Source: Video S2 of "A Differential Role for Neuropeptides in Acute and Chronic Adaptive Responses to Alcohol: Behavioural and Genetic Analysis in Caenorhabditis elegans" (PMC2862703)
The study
The authors expose C. elegans to ethanol, either acutely during a test or for hours beforehand followed by removal, and measure movement and navigation in a "food race", in which worms are placed on an agar plate opposite a spot of E. coli. They also test mutants.

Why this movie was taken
It is the acute-exposure example, to be compared with an ethanol-naive worm and a worm withdrawn from ethanol. It shows one wild-type (N2) young adult on a food race plate containing 250 mM ethanol (nominal), recorded after 5 min on the plate; the text implies no earlier ethanol exposure. Single panel, grey-scale, dissecting microscope, no fluorescent marker; the worm is the dark object on pale agar. The food is not labelled in the frames. The methods describe 30 s recordings of up to 150 frames (about 0.2 s per frame if this file is one complete recording, which is not stated). Playback is 2x normal speed. No clock or scale bar.

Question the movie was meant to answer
How does a wild-type worm move, and what body posture does it adopt, while on ethanol?

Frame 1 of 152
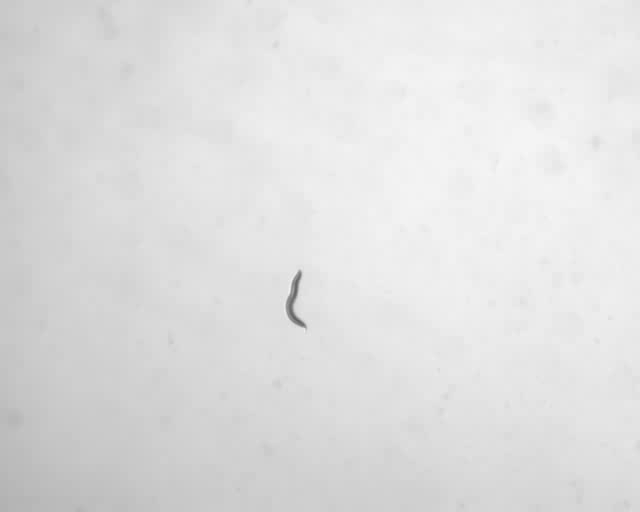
This young adult worm crawls by passing dorsoventral bends along its body. It lies on its side, so those bends show up in the plane of the agar. In C. elegans, cholinergic motor neurons contract the body-wall muscle on one side while GABAergic neurons relax the opposite side. Stretch-sensitive coupling hands each bend to the next segment, and the muscles work against a pressurised, elastic cuticle. Command interneurons choose forward or reverse, and head sensory neurons bias steering toward food odour.

Ethanol probes this whole chain. In other work it opens the BK potassium channel SLO-1, which shortens presynaptic depolarisation and reduces transmitter release, and it flattens body bends and slows crawling. After 5 min, the tissue is probably still loading with ethanol, so the internal dose may be well below 250 mM.

At this moment the worm holds a shallow posture: the half toward the blunter end is almost straight, and one broad bend occupies the other half, which ends in a fine, pale point, probably the tail. An unexposed crawler usually carries a fuller S, so weak muscle drive is plausible, but a single frame could equally catch a pause or a turn. Whether the bend travels will decide.

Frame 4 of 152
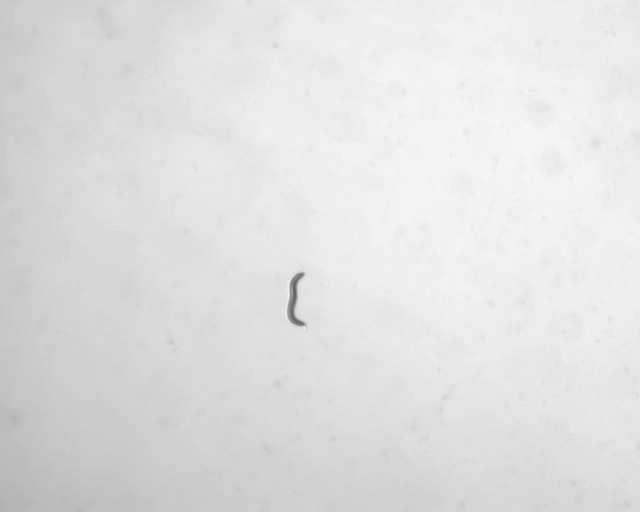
The worm is starting a new bend at its blunt end while the older bend moves toward the pointed end. That is the sequence of forward crawling, and it supports the pointed end being the tail. The nearly straight front half has curled toward the same side as the tail, and the rear bend now sits closer to the tail and is tighter, with a shallow opposite bend between them.

So motor output still spreads along the body at this dose: head motor circuits probably set the new bend, and B-type motor neurons relay it backward through stretch coupling. A pause now looks unlikely, and the straight front half in the first note was at least partly a phase of the wave.

The tail has barely moved, and the head has swung sideways more than it has advanced. Slippage or weak drive could explain this, but the interval, perhaps 0.6 s, is too short to judge speed or an ethanol effect.

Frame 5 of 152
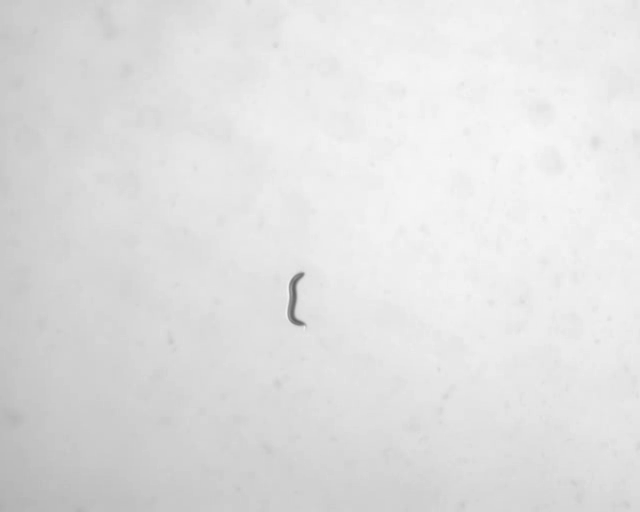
The worm carries its forward wave a small step further. The bends behind the head and near the tail still open to the same side, with a shallow opposite curve between them, but both have moved toward the tail by about 4% of body length, and neither end has clearly advanced.

That is about the pace per frame of the previous interval, so the worm has not paused, although the change looks slight. If frames are about 0.2 s apart, a bend moving at this rate with same-side bends a little over half a body length apart would give a cycle of roughly 3 s. Unexposed adults on agar typically take around 2 s per undulation. The wave may be somewhat slow, as weakened neuromuscular transmission under ethanol could produce, but one step is too short to tell. The bends keep their depth, so body-wall muscle probably holds its tone rather than going slack, although the elastic cuticle and agar could also help hold the shape.

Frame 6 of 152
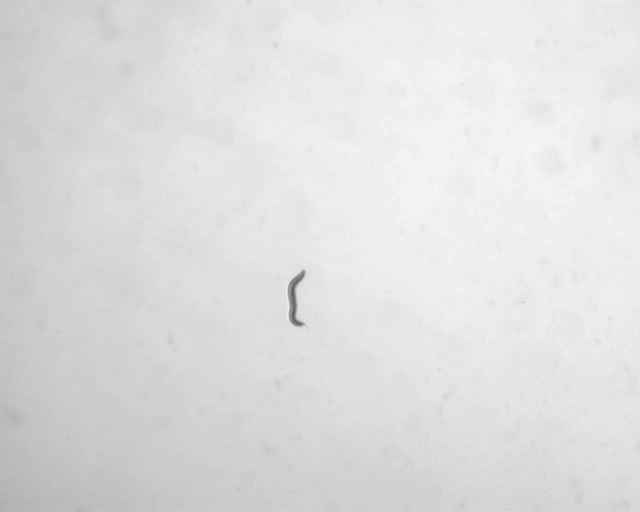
The worm is ending one head swing: the head tip, which in the previous frame continued the neck curve, has unbent and now lies nearly in line with the neck. Head muscle on that side is therefore releasing, probably as motor neurons such as SMD and RMD begin to shift drive to the opposite side. Meanwhile the bend behind the head has moved back by close to a tenth of body length and the rear bend has tightened closer to the tail, as expected if the body circuit is still relaying each curve.

At this early exposure, then, ethanol has not silenced either the head rhythm or its relay. The bends remain shallow through mid-body, compatible with weakened muscle drive but not proof of it. The head has reached forward by about 2% of body length while the tail tip has hardly moved, so part of that gain may be unbending rather than true progress.

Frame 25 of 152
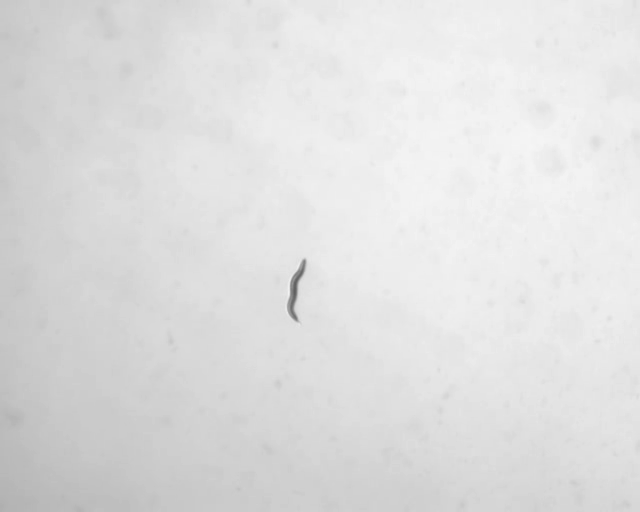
The worm keeps its locomotor rhythm, but each wave yields little travel. Its head swings one way, back and out again, returning to a similar phase after roughly 13 frames, about 2.6 s if frames are 0.2 s apart. The bend behind the head passes through mid-body into the rear, so head motor circuits and wave relay still work. The rear bend, flatter than the hooked tail curve it replaced, then lingers near the tail for about six frames. In the last two frames all the bends shift slightly back toward the head, so forward relay has stopped and the wave may be starting to run the other way.

Over this interval the head advances nearly a fifth of a body length, but the tail follows much less; part of the head's gain is the body straightening. An unexposed adult typically covers about half a body length or more in this time. Shallow bends push poorly against the agar and slip, so ethanol probably weakens muscle drive more than rhythm generation, perhaps through SLO-1. Without the naive worm, deliberate dwelling remains possible.

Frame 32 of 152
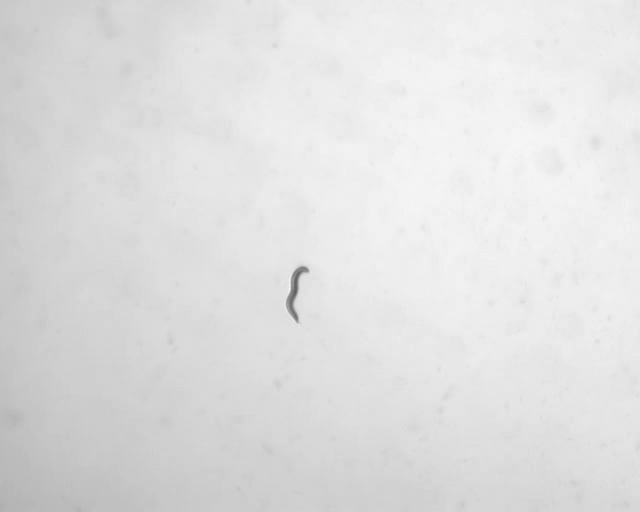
The worm backs up slightly, then throws its head into a sharp hook. Bends throughout the body shift toward the head together: from about frame 23 to frame 32 the rear bend moves from near the tail to about 70% of body length, and the opposite mid-body curve and the neck curve move headward with it. The body's centre draws back by about 4% of body length. Passive unbending would not carry every bend the same way, so this is most likely a weak, brief backward wave. In other work, AVA command interneurons and A-type motor neurons drive such tail-to-head waves.

Meanwhile the head tip first flexes slightly away from the tail-hook side and straightens. Then, starting within about one frame step, it swings to the opposite side and deepens into a hook bent roughly at a right angle to the neck. Head motor neurons can therefore still drive head muscle hard, so the earlier idea of weakened muscle drive should be limited to the body behind the neck, if it holds at all. A right-angle head bend is also within the range of ordinary head swings in the study's unexposed worm, so ethanol need not have exaggerated it. It could be a normal swing or the start of a steering turn.

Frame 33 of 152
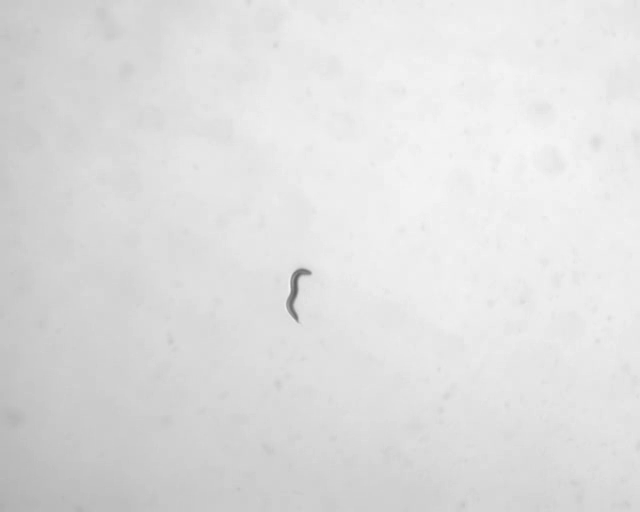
The worm is passing its head hook back into the neck, the first step in turning a head swing into a body bend. The head tip, curled over in the previous frame, has straightened, and the sharpest curvature now lies just behind it, so a longer stretch of head points roughly across the body axis. Head muscle at the tip is probably relaxing while neck muscle on the same side contracts, so head and body motor circuits are coupled at least as far as the neck.

Behind the neck the worm barely changes. The rear bend and tail tip hold their places, so the headward shift of the last interval has ended, and forward relay is restarting from the head before the rear of the body joins in. The front of the body has drawn slightly toward the tail, but with the tail still, this is folding at the neck rather than more backing. Whether the hook is an ordinary swing or a steering turn is still open.

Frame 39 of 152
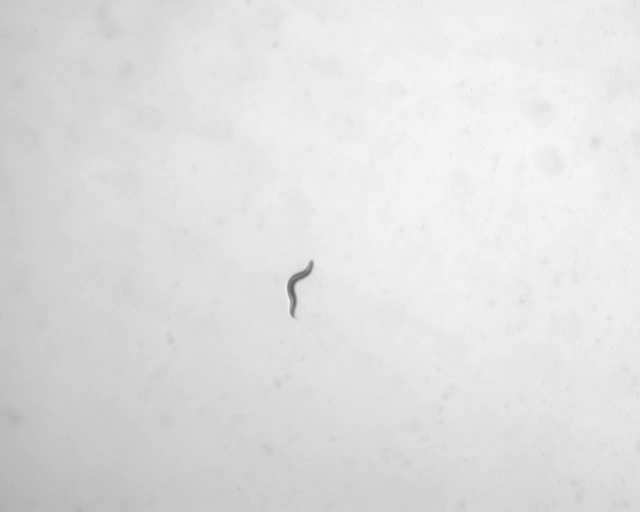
The worm resumes forward crawling: the head hook becomes a body bend and travels back to just ahead of mid-body, while the rear bend moves close to the tail. The brief backing before the hook has therefore given way to head-to-tail relay. Once the bend has passed the neck, the head tip flexes the other way, so head muscle alternation and its handoff to body motor neurons both still work. The head's return toward its earlier heading favours an ordinary, deep head swing over a committed turn.

The body's centre now advances, but by less than a tenth of a body length in roughly 1.2 s, if frames are 0.2 s apart, and much of the tail's movement is sideways. As the neck bend moves back along the body, it also shifts tailward over the agar by about a sixth of a body length, cutting the corner the head had made. In an efficient crawler the body follows the head's path and bends stay nearly fixed on the agar, so this is direct evidence of slippage. Shallow bends from ethanol-weakened body muscle drive could explain it, but agar surface conditions could contribute.

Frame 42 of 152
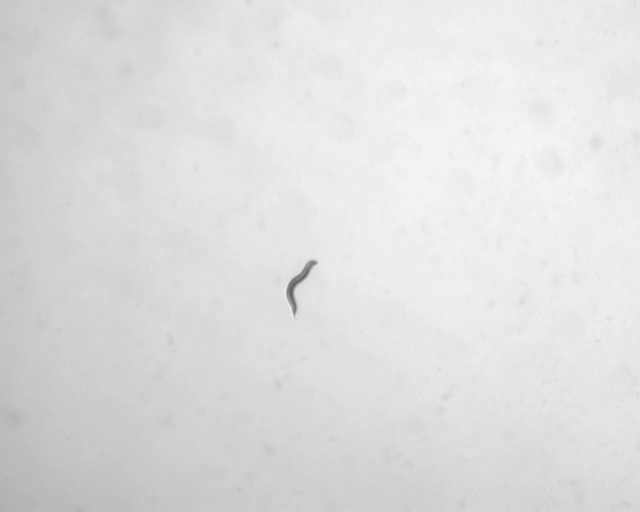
The worm completes another wave cycle but gains almost no ground. Its head tip straightens over two frame steps, then snaps in about one step into a hook on the same side as the hook at frame 32. That repeat comes after about ten frames, or 2 s if frames are 0.2 s apart, close to the usual crawling rhythm, so the head oscillator seems neither slow nor weak. It also favours the earlier hook being part of the rhythm rather than a one-off turn.

The opposite head swing between them was smaller and leaves only a faint bend behind the head. Uneven dorsal and ventral drive, from steering or perhaps ethanol, could explain this.

Meanwhile the main bend moves back to mid-body and broadens, and the rear bend runs off the tail, leaving the back half in one shallow arc. Relay therefore continues, yet the main bend again slides tailward over the agar while the tail tip hardly moves. This strengthens the case for slippage over failed rhythm, though it doesn't show that ethanol causes it.

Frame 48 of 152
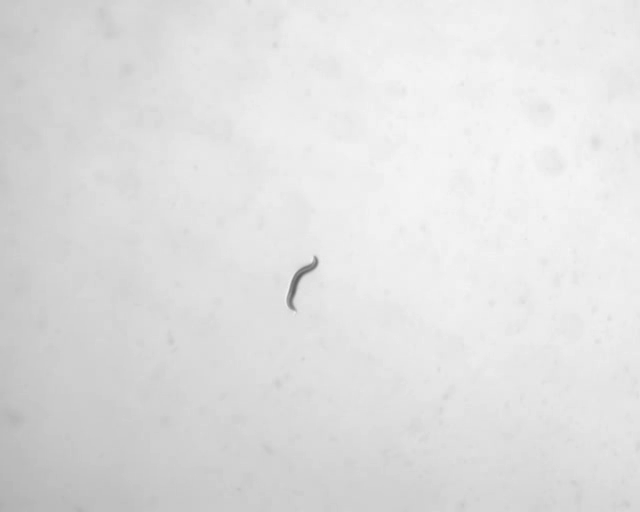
The worm swings its head fully to the other side while the body relays the previous swing backward, so rhythm and handoff both persist. The head hook first lengthens into a neck bend, the tip straightens, then it flips and deepens into a sharp opposite hook about five frames after the last one. At 0.2 s per frame, that is a half-cycle of about 1 s. Because this swing is strong, the uneven dorsal and ventral head drive suggested in the last note looks variable rather than fixed.

The weak bend from the earlier, smaller swing has almost flattened at mid-body, between two fuller curves on the opposite side. Weak motor drive there, or its passive smoothing by the cuticle, could explain this.

The main bend passes about a third of the way along the body toward the tail, yet the tail tip advances by less than a tenth of a body length, and the bend slides tailward over the agar by about a quarter. Much of the wave is therefore lost as slip. That fits ethanol-weakened body muscle, but poor grip on the agar would look similar.

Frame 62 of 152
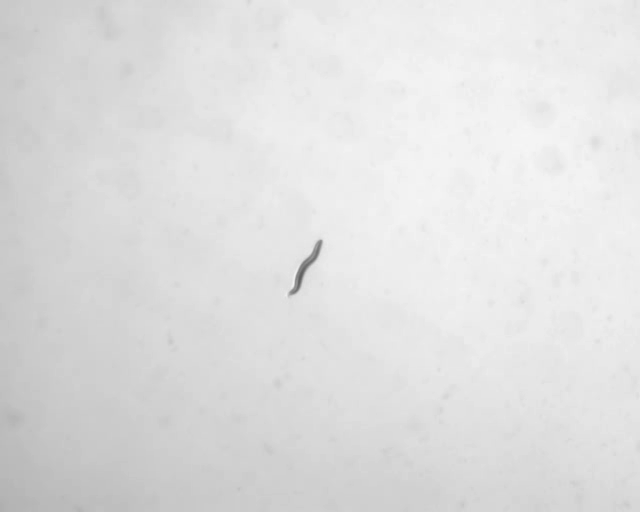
The worm makes its clearest progress so far, because one head swing now grows into a full body wave that it uses for push. The strong head hook lengthens into a neck bend, then travels through mid-body almost to the tail in about 14 frames, roughly 2.8 s at 0.2 s per frame. Meanwhile the head flips to the other side and back again. Midway, the body forms the fullest S so far, about as curved as the study's unexposed worm usually is, so body-wall muscle can still bend deeply; the weak body drive proposed earlier must be variable, not a fixed ceiling.

Head and tail both shift forward, and the body's centre gains a little over a fifth of a body length, so this is true travel. The bend still slides tailward over the agar, by about a sixth of body length while the S is deep and a quarter as it flattens near the tail. Even at its best the worm gains only about a third of the distance its wave travels, against nearly three quarters in the unexposed worm. So deeper bending helps, but shallow bends may not be the only cause of slip; poor grip is still possible. The next head swings are smaller and the posture is shallow again, perhaps because ethanol makes muscle recruitment inconsistent, although ordinary variation remains possible.

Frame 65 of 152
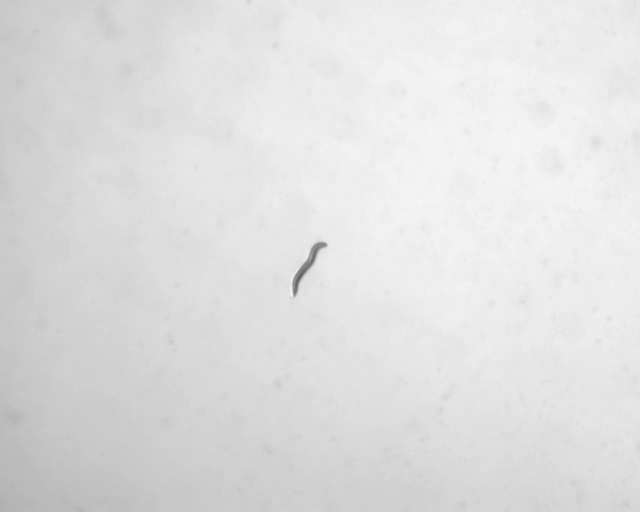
The worm launches another strong head swing while its body finishes passing older bends off the tail. The head tip, nearly in line with the neck at first, curls into a sharp hook that then lengthens slightly. Head muscle can therefore still be recruited fully, so the smaller swings in the last note were a passing variation rather than a decline.

Behind the neck, the broad bend moves from mid-body into the rear while the tail hook unbends, so relay reaches the last segments. Yet neither end clearly advances: the head moves sideways, and the tail tip swings into line with the new rear curve. With only shallow curves behind the hook, the body probably gains little push, consistent with slip.

Head and tail both change mostly in the same single step, so uneven frame timing may exaggerate this snap, and perhaps the earlier ones. Their abruptness is weak evidence for an ethanol effect on head drive.

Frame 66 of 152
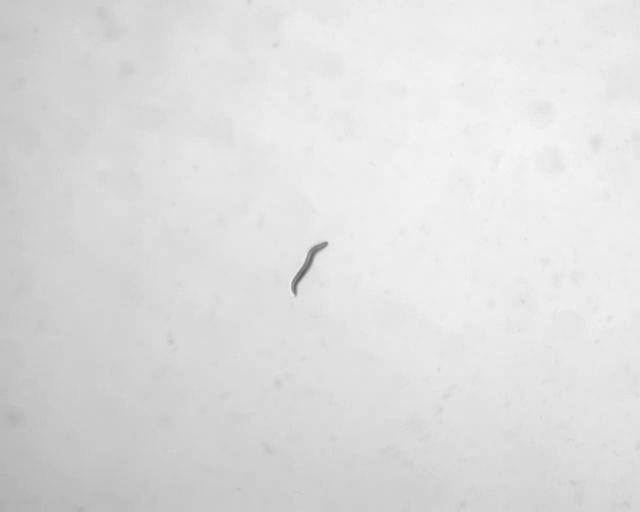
The worm turns its head hook into a neck bend within a single step, and the older bends shift tailward with it, so the whole wave moves as one. The head tip straightens and lifts slightly back toward the earlier heading, while the sharpest curvature now sits just behind the head. Tip muscle is probably relaxing as neck muscle on the same side takes over. The opposite mid-body curve moves back too, and the rear bend tightens nearer the tail. That coordination suggests intact coupling between head circuits and body motor neurons, with no sign here of the headward shift that came before the frame 32 hook.

The neck bend moves back over the agar by very roughly a tenth of a body length, yet the head gains almost nothing and the tail tip shifts only a few percent, partly by curling. Most of this step is therefore slip, as before. Ethanol-weakened body muscle remains a possible cause, but one step cannot separate it from poor grip.

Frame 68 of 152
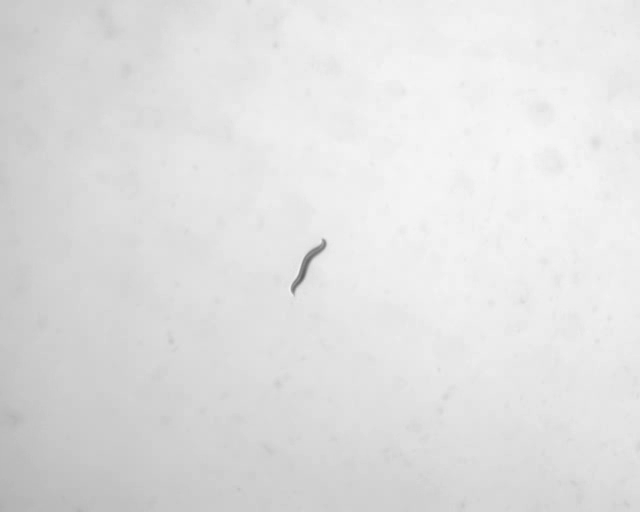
The worm reverses its head swing while the body relays the previous one tailward. The head tip, which continued the neck's line, now hooks sharply to the opposite side, so head muscle on that side can be recruited strongly soon after the other. The last opposite hook was about three frames ago, probably a half-cycle of well under a second, giving no hint that ethanol has slowed the head oscillator.

The neck bend broadens as it moves back by roughly a tenth of body length, and the rear curve squeezes close to the tail. Head and tail ends still gain no clear ground, so this handoff again goes mostly into slip. The curves behind the hook remain shallow, consistent with weak push from ethanol-affected body muscle, though not proof of it.

The whole body barely changes in the first step and shifts together in the second, which strengthens the suspicion of uneven frame timing.

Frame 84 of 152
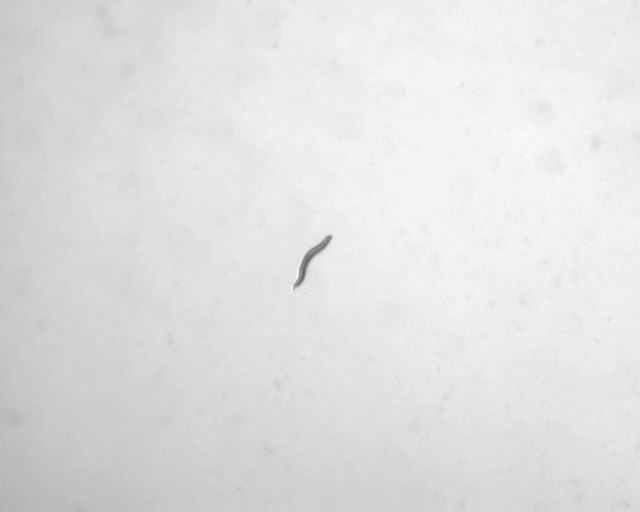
The worm runs through more than a full locomotor cycle, but its body turns little of that rhythm into travel. The head hook straightens and passes back as a neck bend, then the tip flips to the other side. That side last hooked at frame 65 and does so again at about frame 76, 11 frames or roughly 2.2 s later if frames are 0.2 s apart. The sub-second half-cycle in the last note was therefore one short swing in an uneven cycle.

The older main bend reaches the tail, so relay works along the whole body. The bend from the frame 68 hook flattens until mid-body is nearly straight, then deepens again near the tail, so the signal to bend is passed on even where mid-body muscle barely shows it. Weakened neuromuscular drive at mid-body, perhaps through SLO-1, could cause the flattening, as could elastic smoothing, and a thinner, more flexible tail could restore the bend.

The newest bend slides tailward over the agar by a quarter to a third of body length, while the tail gains less than a tenth across the interval. Shallow waves again lose most of their push to slip, more than the deeper S before frame 62 did.

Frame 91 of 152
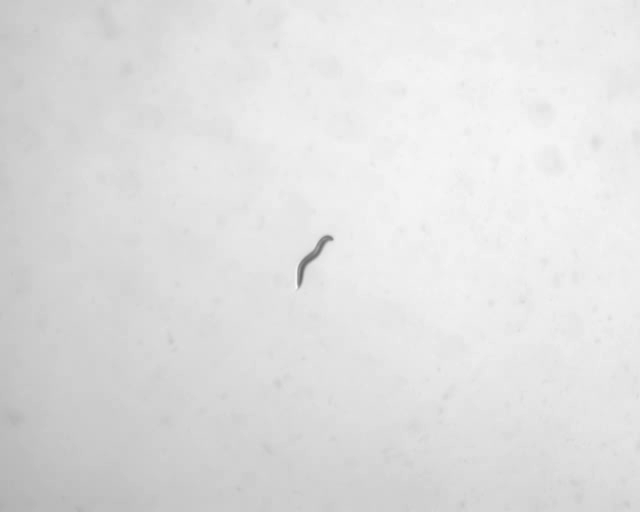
The worm keeps relaying its wave but still barely travels. Its head tip first flexes weakly to one side, and that flexion lengthens into a shallow neck bend. The tip then snaps into a sharp opposite hook about five frames later, roughly 1 s at 0.2 s per frame. Uneven head swings thus recur, perhaps from steering, or from ethanol making muscle recruitment inconsistent.

The hook curves the same way as the main mid-body bend. If that bend began as the frame 76 hook, the cycle took about 15 frames, or 3 s. This is longer than earlier cycles, but one slow cycle isn't evidence of progressive slowing.

The rear bend runs off the tail, which straightens sideways with little forward gain. The main bend slides tailward over the agar by about a tenth of body length while tightening slightly, and the body's centre gains only about 2%, so a modest deepening isn't enough to stop slip.

Near-identical frame pairs alternate with jumps, so the snap's abruptness probably reflects uneven frame timing.

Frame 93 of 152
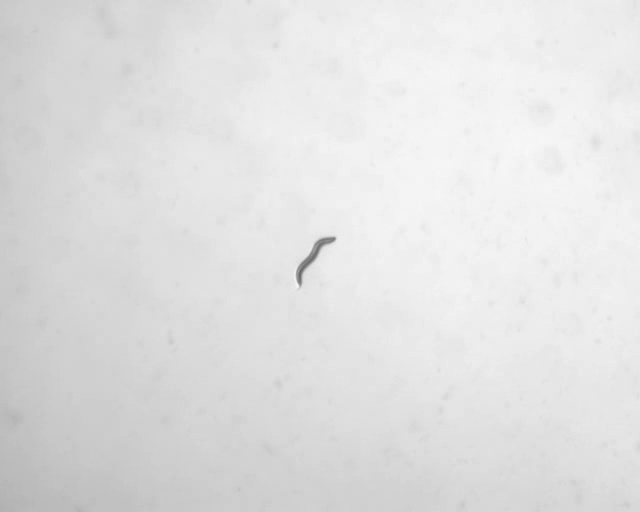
The worm passes its newest head hook into the neck while the older same-side bend moves closer to the tail, so one forward wave is still coordinated from head to rear. The head tip straightens and swings slightly back toward the earlier heading, leaving the sharpest curve behind the head. Tip muscle is probably relaxing as neck muscle on the same side contracts, the same handoff seen at frames 33 and 66.

Both bends shift tailward by roughly a tenth of body length and stay about half a body length apart. That spacing is not far from the wavelength typical of crawling on agar, so ethanol has probably left intersegmental coupling largely intact, whatever it does to bend depth. Head and tail gain only a few percent, and much of the head's gain comes from unbending. Most of the wave therefore still slips over the agar, compatible with weak push from shallow bends, although poor grip remains possible.

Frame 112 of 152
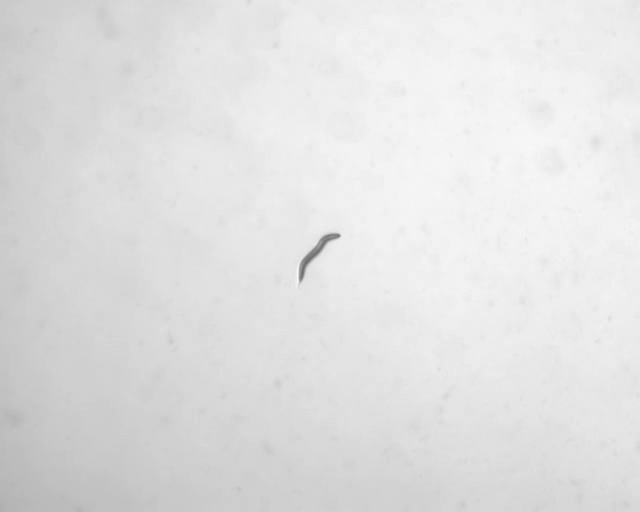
The worm completes one more head-to-tail wave, but its rhythm falters first. The head tip flexes weakly away from the last hook, straightens again, then commits to a strong swing in that same direction and finally flips back. During this hesitation the rear bend hardly moves. Once the head commits, the next bend passes through mid-body into the rear, so relay works but may wait on the head.

The same-side hook returns about 18 frames after the one at frame 91, or 3.6 s at 0.2 s per frame. That is longer than the earlier cycles of roughly 2-3 s, so progressive slowing as ethanol loads is now more plausible, though one aborted swing could account for the delay.

The strong opposite hook again fades to a faint curve at mid-body, as after frame 68. Head and tail gain less than a tenth of a body length over the whole cycle. Weak body-muscle recruitment under ethanol fits this shallow bending and slip, but isn't proven by it.

